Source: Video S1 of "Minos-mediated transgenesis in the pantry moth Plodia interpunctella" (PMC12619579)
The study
The authors test the Minos transposase, derived from a fly, as a tool for inserting transgenes into the germline of a moth. They inject early embryos with transposase mRNA and a donor plasmid carrying a fluorescent marker, then cross the survivors and screen later generations.

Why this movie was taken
It documents the marker in living second-generation (G2) descendants of embryos injected with the plasmid pMi[3xP3::EGFP]. The background is the white-eyed wFog strain, whose larval cuticle is unusually translucent. Green is EGFP driven by 3xP3, a promoter used as a marker of eye and glial tissues; some green in the body can be autofluorescence. Single view through a fluorescence stereomicroscope with an EGFP filter set. Two first-instar animals are in the field: left, one shortly before hatching; right, one during hatching. Playback is at real-time speed; no clock or scale bar is visible in the frames seen. Uninjected embryos hatch about 78–82 h after laying at 28 °C.

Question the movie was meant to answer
Where is marker fluorescence found in the animals around hatching, and can it be made out in live, moving individuals?

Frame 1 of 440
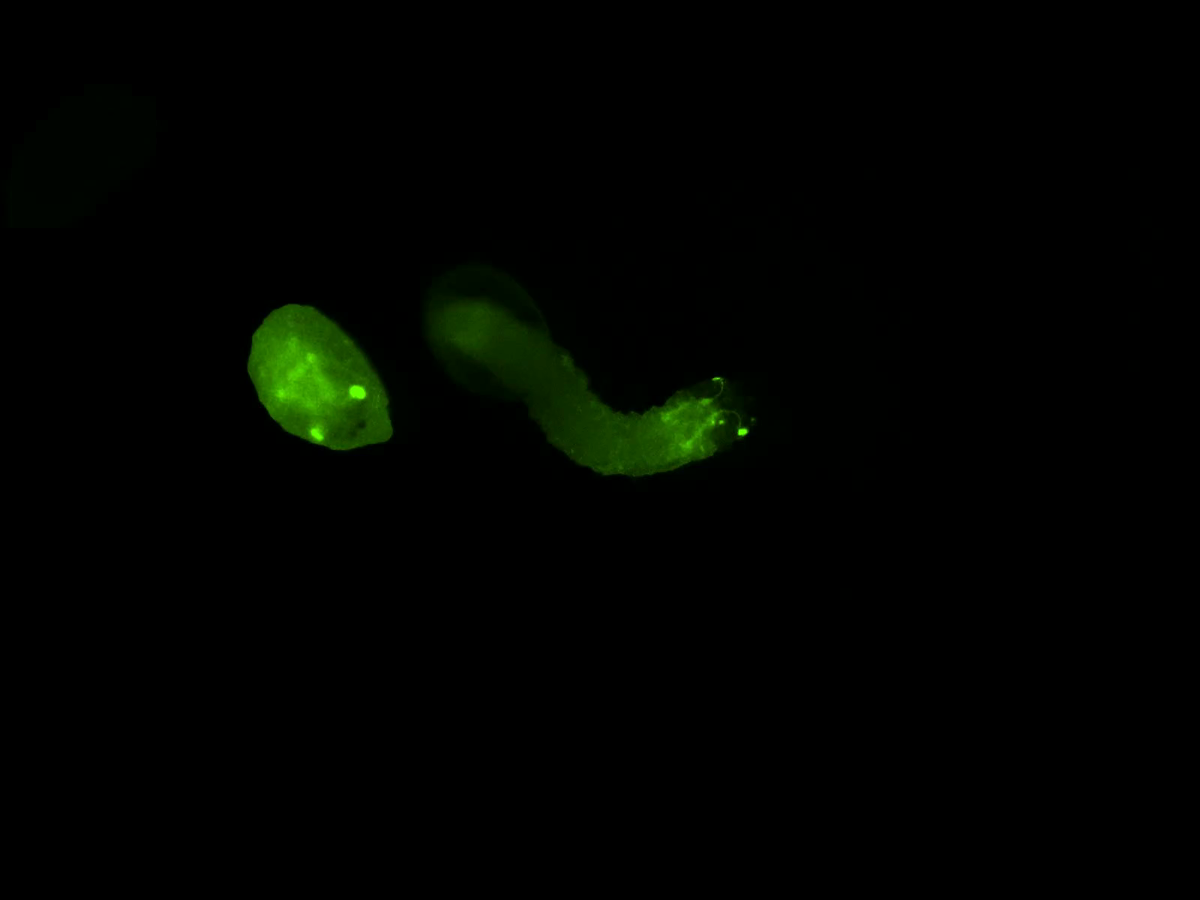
These are two first-instar pantry moth larvae at the boundary between embryonic and free life. A caterpillar finishes development folded inside the chorion, bites through it, and works its way out head first by muscular waves along the body. It sees with small lateral eyes, the stemmata, whose photoreceptor axons run to the brain. The 3xP3 promoter carries synthetic binding sites for Pax6-type regulators [PMC4501736], so EGFP should mark these eyes and some glia if the Minos insertion has been inherited and is expressed. The movie tests whether that pattern can be read in live, moving animals.

The unhatched larva already expresses the marker strongly: two intense spots flank its head, either side of a pair of dark marks that are probably the mandibles, fitting the left and right stemmata seen through shell and cuticle. Behind them lies a dimmer branched framework with two small bright points, possibly brain or anterior ganglia, though body autofluorescence could add to it. Its sibling is well into hatching, with head and much of the trunk free while the abdomen remains within the faintly outlined chorion. In its otherwise dim head, each lateral eye connects to a thin, curved process running back to brighter tissue, probably the stemmatal nerve reaching the brain. EGFP may fill the axons, their wrapping glia, or both. The patchy signal behind the head could include glia, but the diffuse trunk glow may be autofluorescence.

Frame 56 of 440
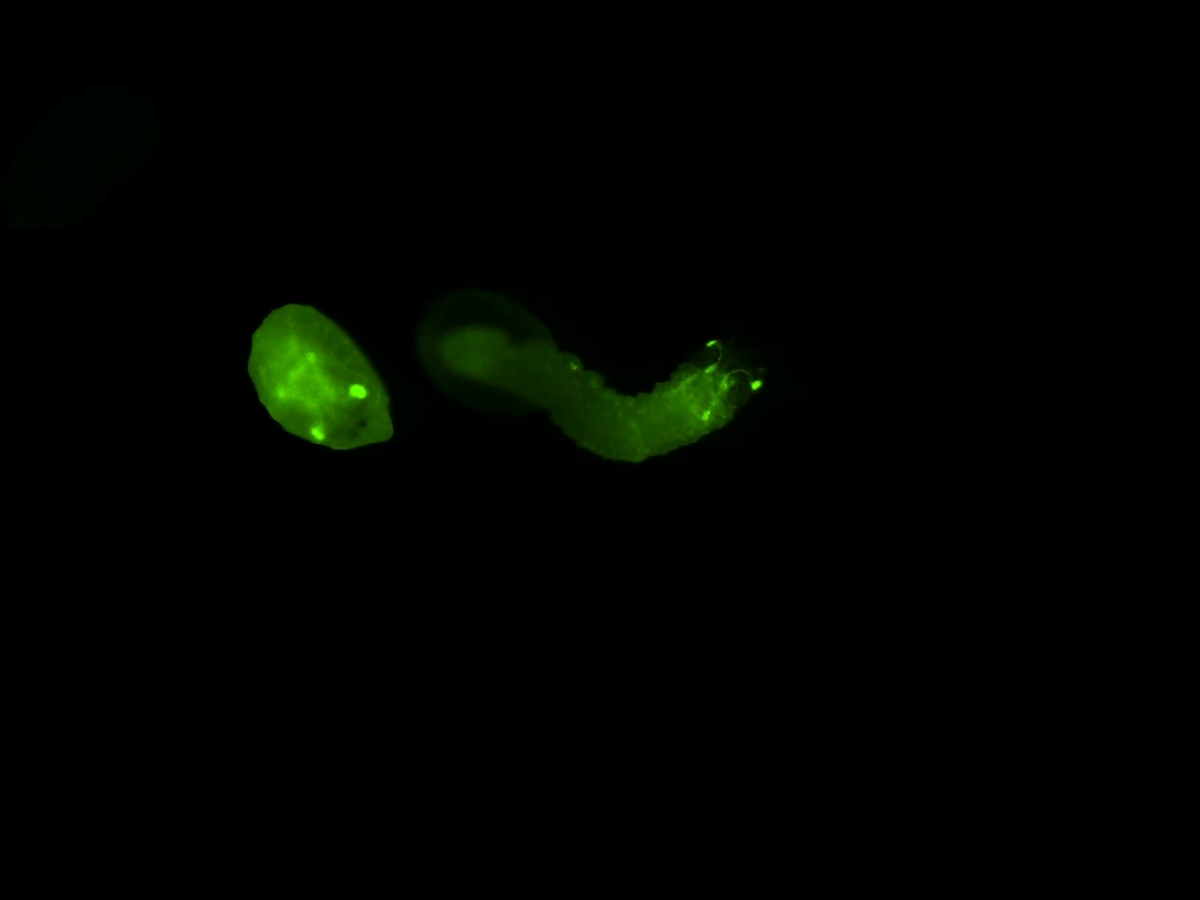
The hatching larva is swinging and rolling its free front end while its abdomen stays anchored in the chorion. Its trunk muscles are probably bending the body against internal fluid pressure, and the flexible shell shifts and tilts with these efforts. The abdomen has made no clear progress out of it.

As the head lifts and turns, one stemmatal spot brightens while the other dims, then the balance reverses. That is too fast for a change in EGFP expression and comes from the eyes rotating through view and focus. Each curved process stays joined to its eye and to the tissue behind the head throughout, strengthening the reading as stemmatal nerves. Their slack course could let the head move without straining them.

The roll also exposes a bright-edged framework behind the head, possibly glia around the brain, though cuticle folds could contribute. The unhatched sibling is still, and its eye signal is steady, so the marker is readable in both animals.

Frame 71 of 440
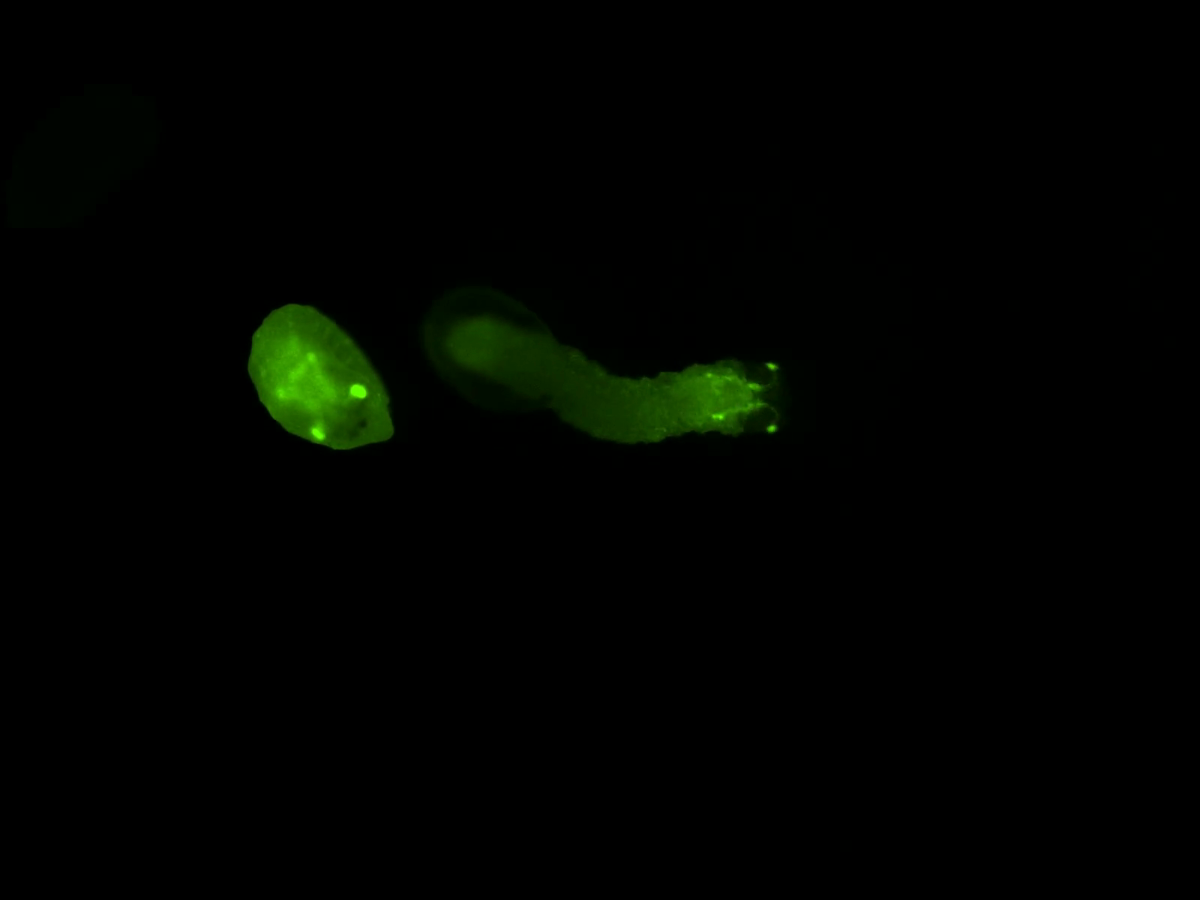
The hatching larva unbends its front end and rolls its head level, probably by relaxing trunk muscles on one side while those on the other shorten. The swing is smooth and in one direction, and it brings the two stemmatal spots from a skewed view to nearly matched positions on either side of the head. The abdomen remains in the chorion, which shifts only slightly with the body, so this looks like repositioning rather than escape.

The level view reveals a mirror-image pattern. From each eye, the EGFP-bright process arcs inward to the back of the head, where it meets a brighter strand that diverges backward into the front of the trunk. This symmetry makes chance cuticle folds a weaker explanation for the earlier framework. The strands could be glia along the brain or its connectives, but another paired tissue is possible. The unhatched sibling stays still with both eyes clearly marked.

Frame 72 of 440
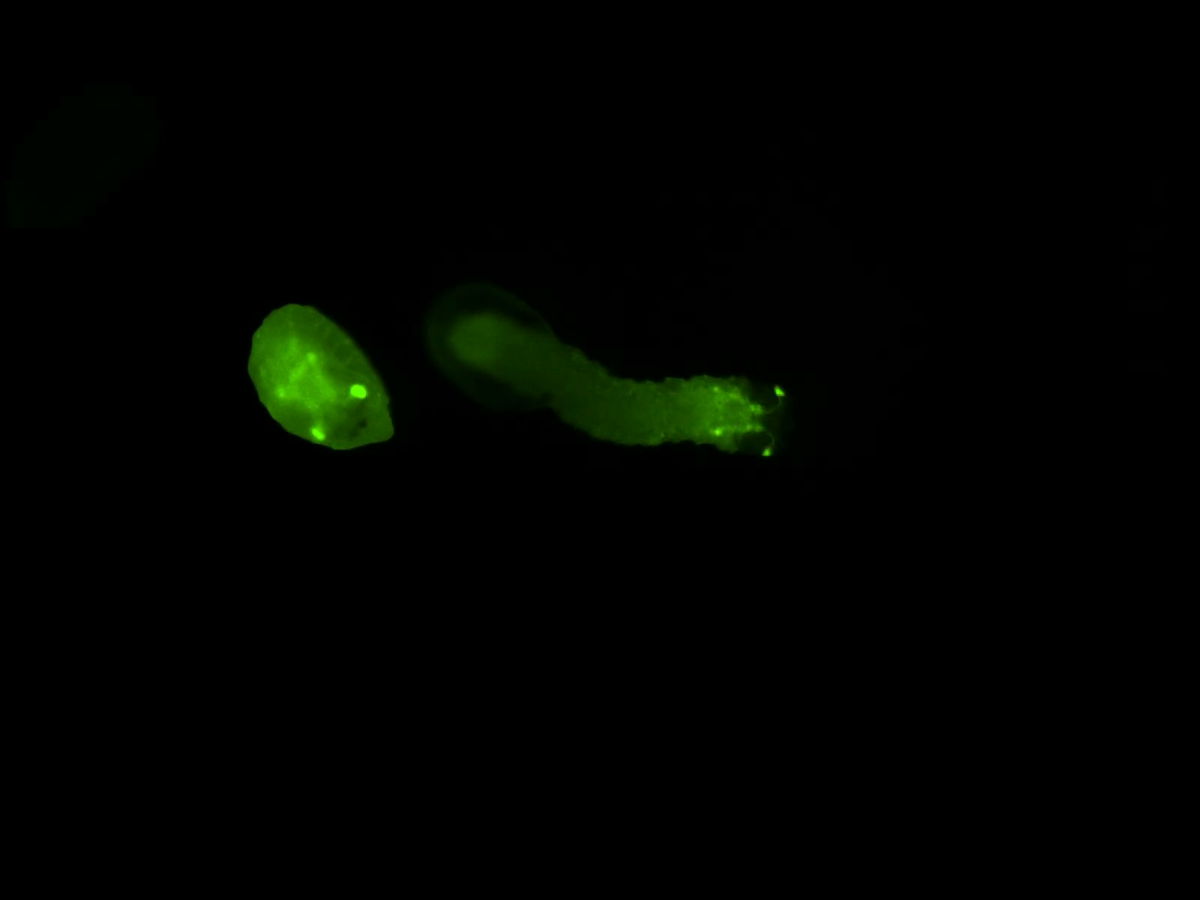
The hatching larva carries its front end sideways, straightening the curve that remained in its trunk, and turns its head the same way. Trunk muscles on the leading side are probably shortening while those opposite yield. The whole shift fits between consecutive frames, so it is a quick swing. The abdomen and chorion hardly move, so the larva is using its held rear as an anchor and gains no obvious exit.

The head turns more than the tissue behind it: the line between the stemmata tilts, while the paired strands keep nearly the same direction as the trunk. Each fine process stays connected and changes its curve, supporting the idea that slack in the stemmatal nerves accommodates head movement. The inner strands therefore seem to sit at the neck or front of the thorax rather than fixed to the head capsule. They could be brain or connective glia, but motion alone cannot identify them.

The unhatched sibling remains still.

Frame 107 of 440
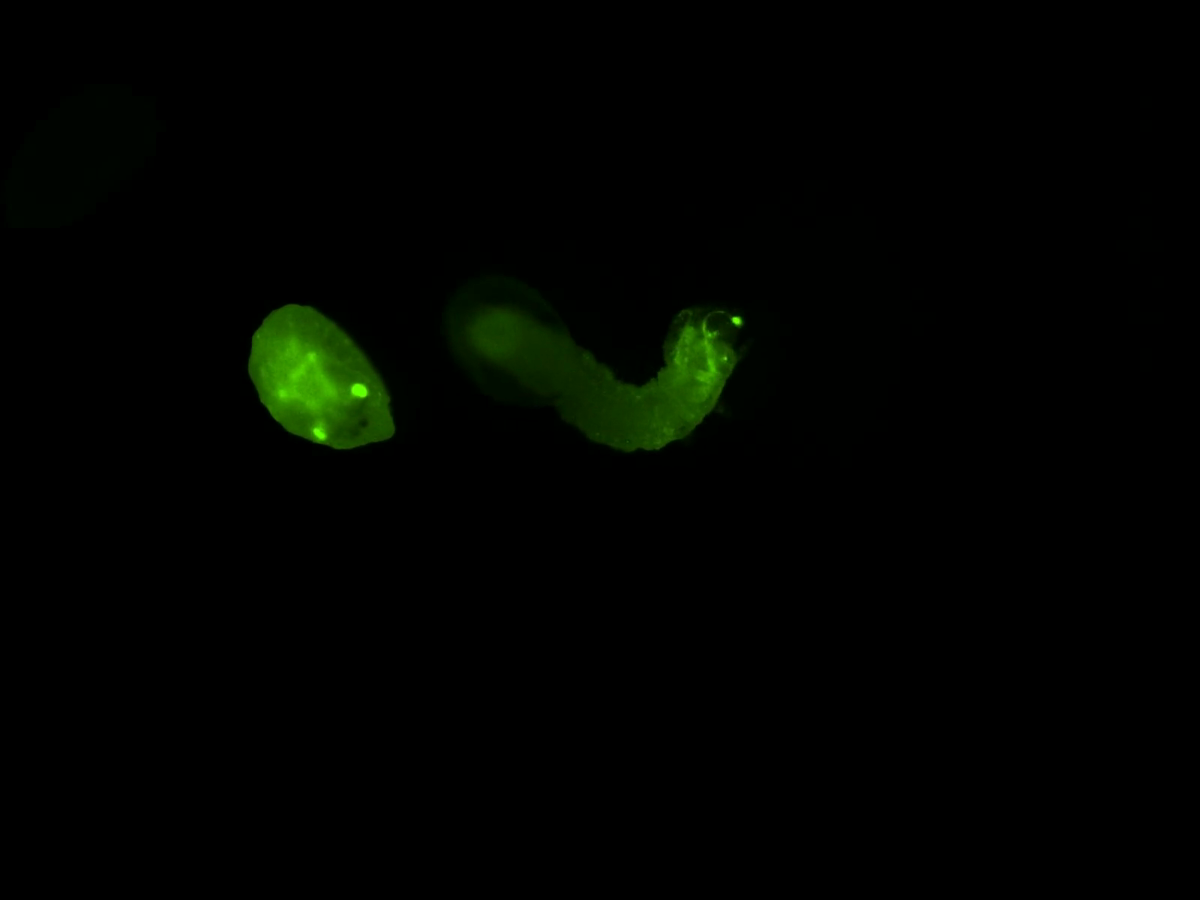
The hatching larva curls its free front end into a deep sideways hook, probably by shortening longitudinal muscles on the inner flank while internal fluid pressure keeps the trunk stiff. The bend builds steadily and tightens most toward the end. The abdomen stays inside the chorion, and both are drawn slightly forward together, so the pull moves the shell rather than freeing the larva. The shell is therefore a yielding anchor.

The head and front trunk also roll as they curl. The stemma on the inner side of the bend fades from view, while the outer one stays bright, so this is a change of viewing angle and not a loss of EGFP. The roll lays out the outer eye's process as a wide loop running into a strand that continues back into the front trunk. That apparent continuity strengthens the case for a visual nerve joining brain-associated tissue. Both strands turn with the trunk, fitting their placement behind the head capsule, but whether glia or neurons carry the marker remains open.

The unhatched sibling stays still.

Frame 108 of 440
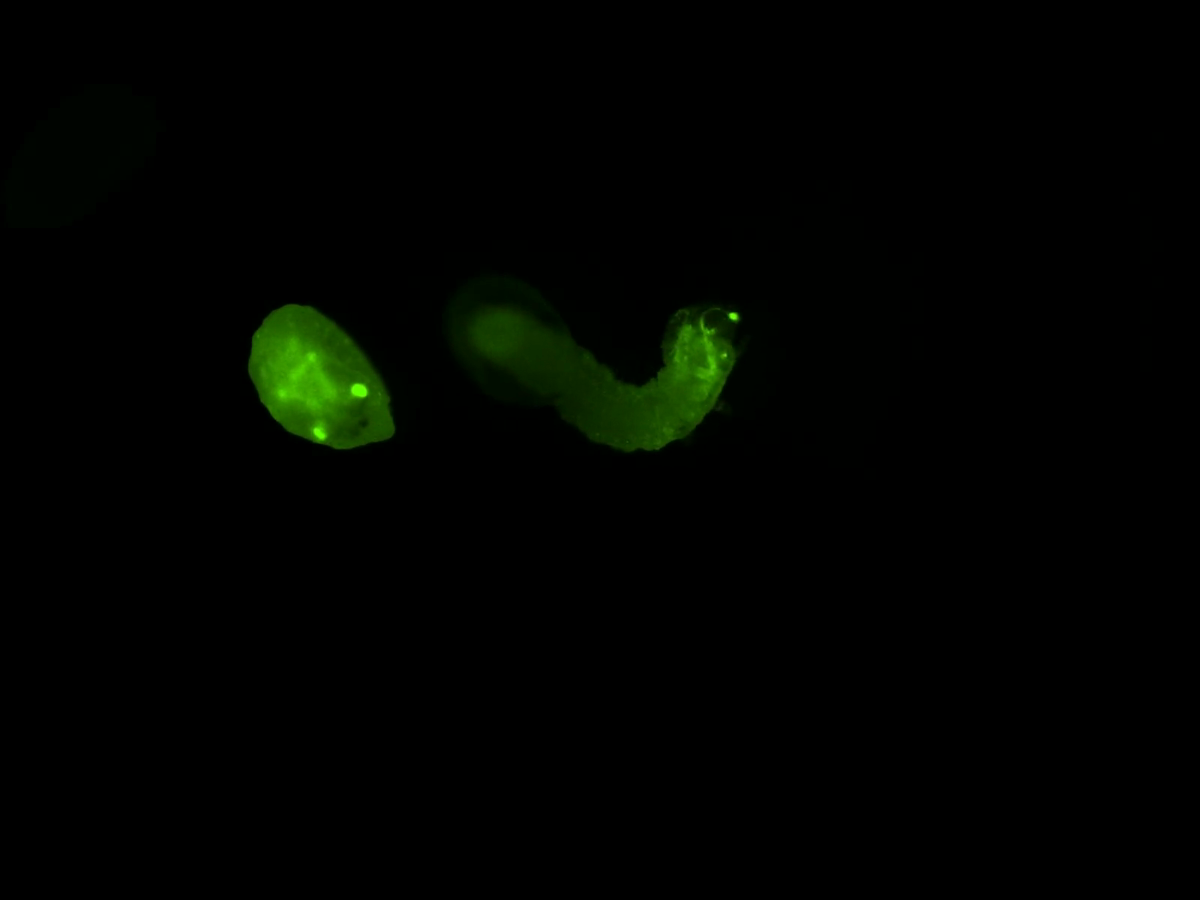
The hatching larva tightens the hook at its front end, turning its head a little farther toward the inside of the bend. The movement is confined to the head and first segments: the outer stemma shifts most, while the mid-trunk, abdomen and chorion stay in place. Muscles of the neck and front thorax are probably finishing the turn while the rest of the body holds its curve, so little new force reaches the shell and the larva gains no exit.

The stemma and its looped process shift together, and the loop keeps its shape. The strand behind moves less toward its rear, where it barely shifts. Its front therefore follows the head while its rear stays with the trunk, as expected of tissue bridging the flexible neck. That suits brain-associated nerve or glia, but does not identify the labelled cells.

The inner stemma remains hidden, and the unhatched sibling is still.

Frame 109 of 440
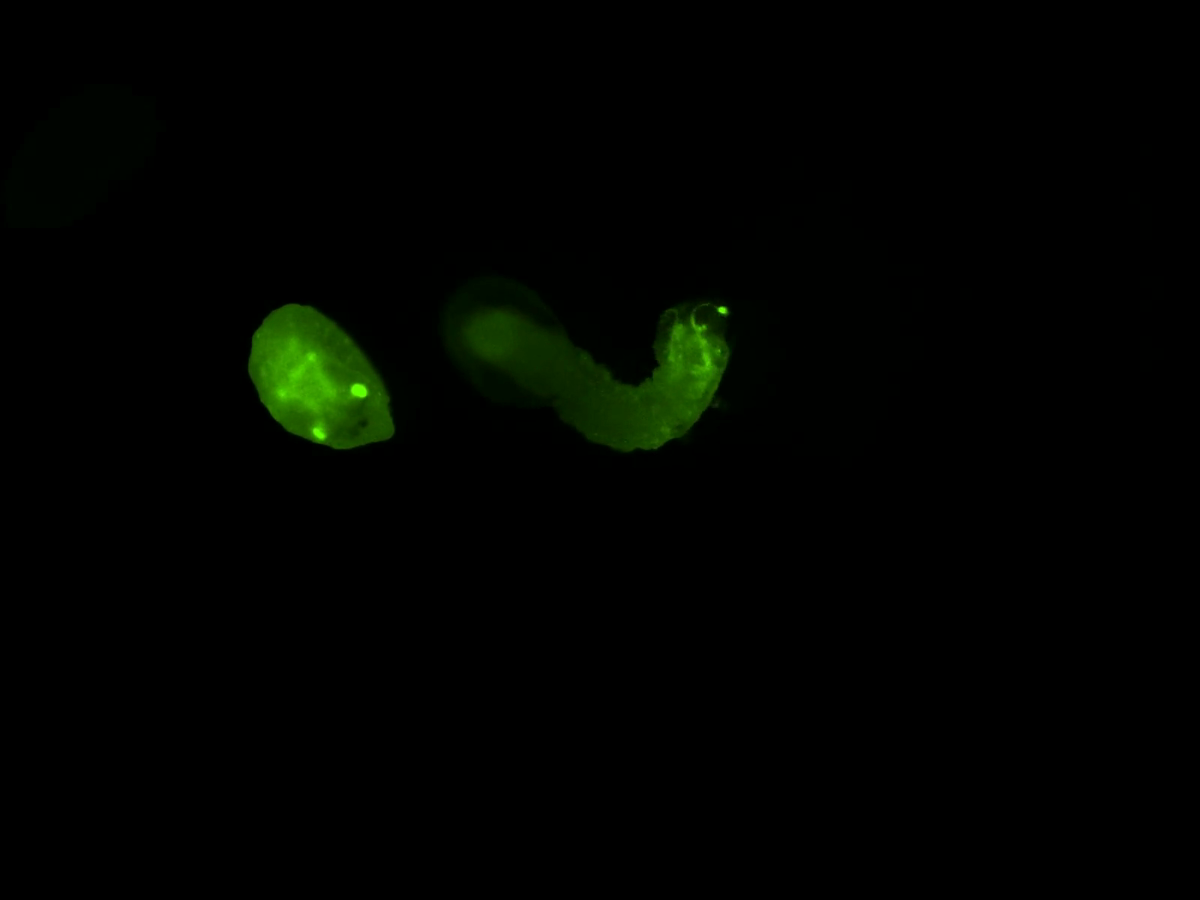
The hatching larva pulls its hook tighter, swinging the head and front thorax farther toward the inside of the bend. Longitudinal muscles on the inner flank are probably still shortening. The outer stemma moves most, the rear of its strand less, and the lower curve of the trunk hardly at all, so bending remains concentrated near the front. The abdomen and chorion slip slightly backward together, away from the head, suggesting that the loosely held shell absorbs the reaction to the swing. The larva gains no exit.

The outer process keeps its wide loop and its link to the strand. On the inner side, a faint arc now shows more clearly, curving down to the front of the other strand. It is probably the second stemmatal nerve, brought into better view by a slight roll, although its stemma stays hidden. This strengthens the paired eye-to-strand layout without distinguishing axons from glia.

The unhatched sibling remains still.

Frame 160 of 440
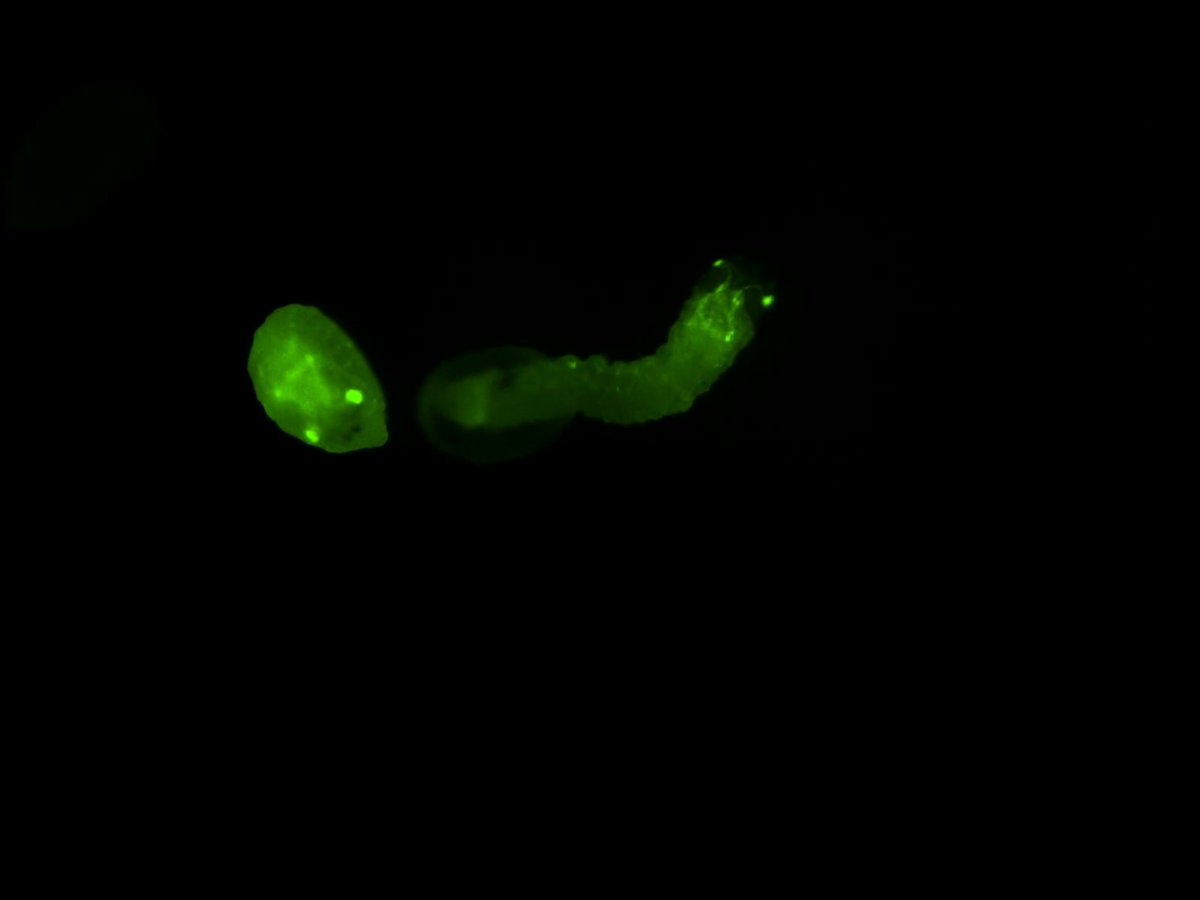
The hatching larva holds its hook, then draws its shell-bound rear in toward its head, so that the whole body bends into a U. It next releases the bend, rolling its front end and extending its trunk forward. Inner-flank muscles probably relax while opposing muscles shorten. The abdomen and chorion then swing together to the other side and slide back as the head reaches outward, and a dark patch, probably a crease, opens on the abdomen's flank inside the shell. With no clear gain in exposed trunk, this looks like another reorientation around a yielding anchor rather than escape.

The roll tests an earlier inference: the faint inner arc first shows a dim tip, then ends in a bright stemma. It is therefore the second eye's process, probably its stemmatal nerve. The opposite stemma then fades from view and returns, again through rotation.

Behind the head, the paired strands now show bright rear patches and cross-links, forming a framework that turns as a unit. Glia around the brain or nearby ganglia would fit, but cell identity remains unresolved.

The unhatched sibling and its shell tip together by about 5° in a single frame step and keep the new pose. Its stemmata turn with the shell, and the hatching larva's shell kicks sideways in the same step, so a passive jolt fits at least as well as a twitch.

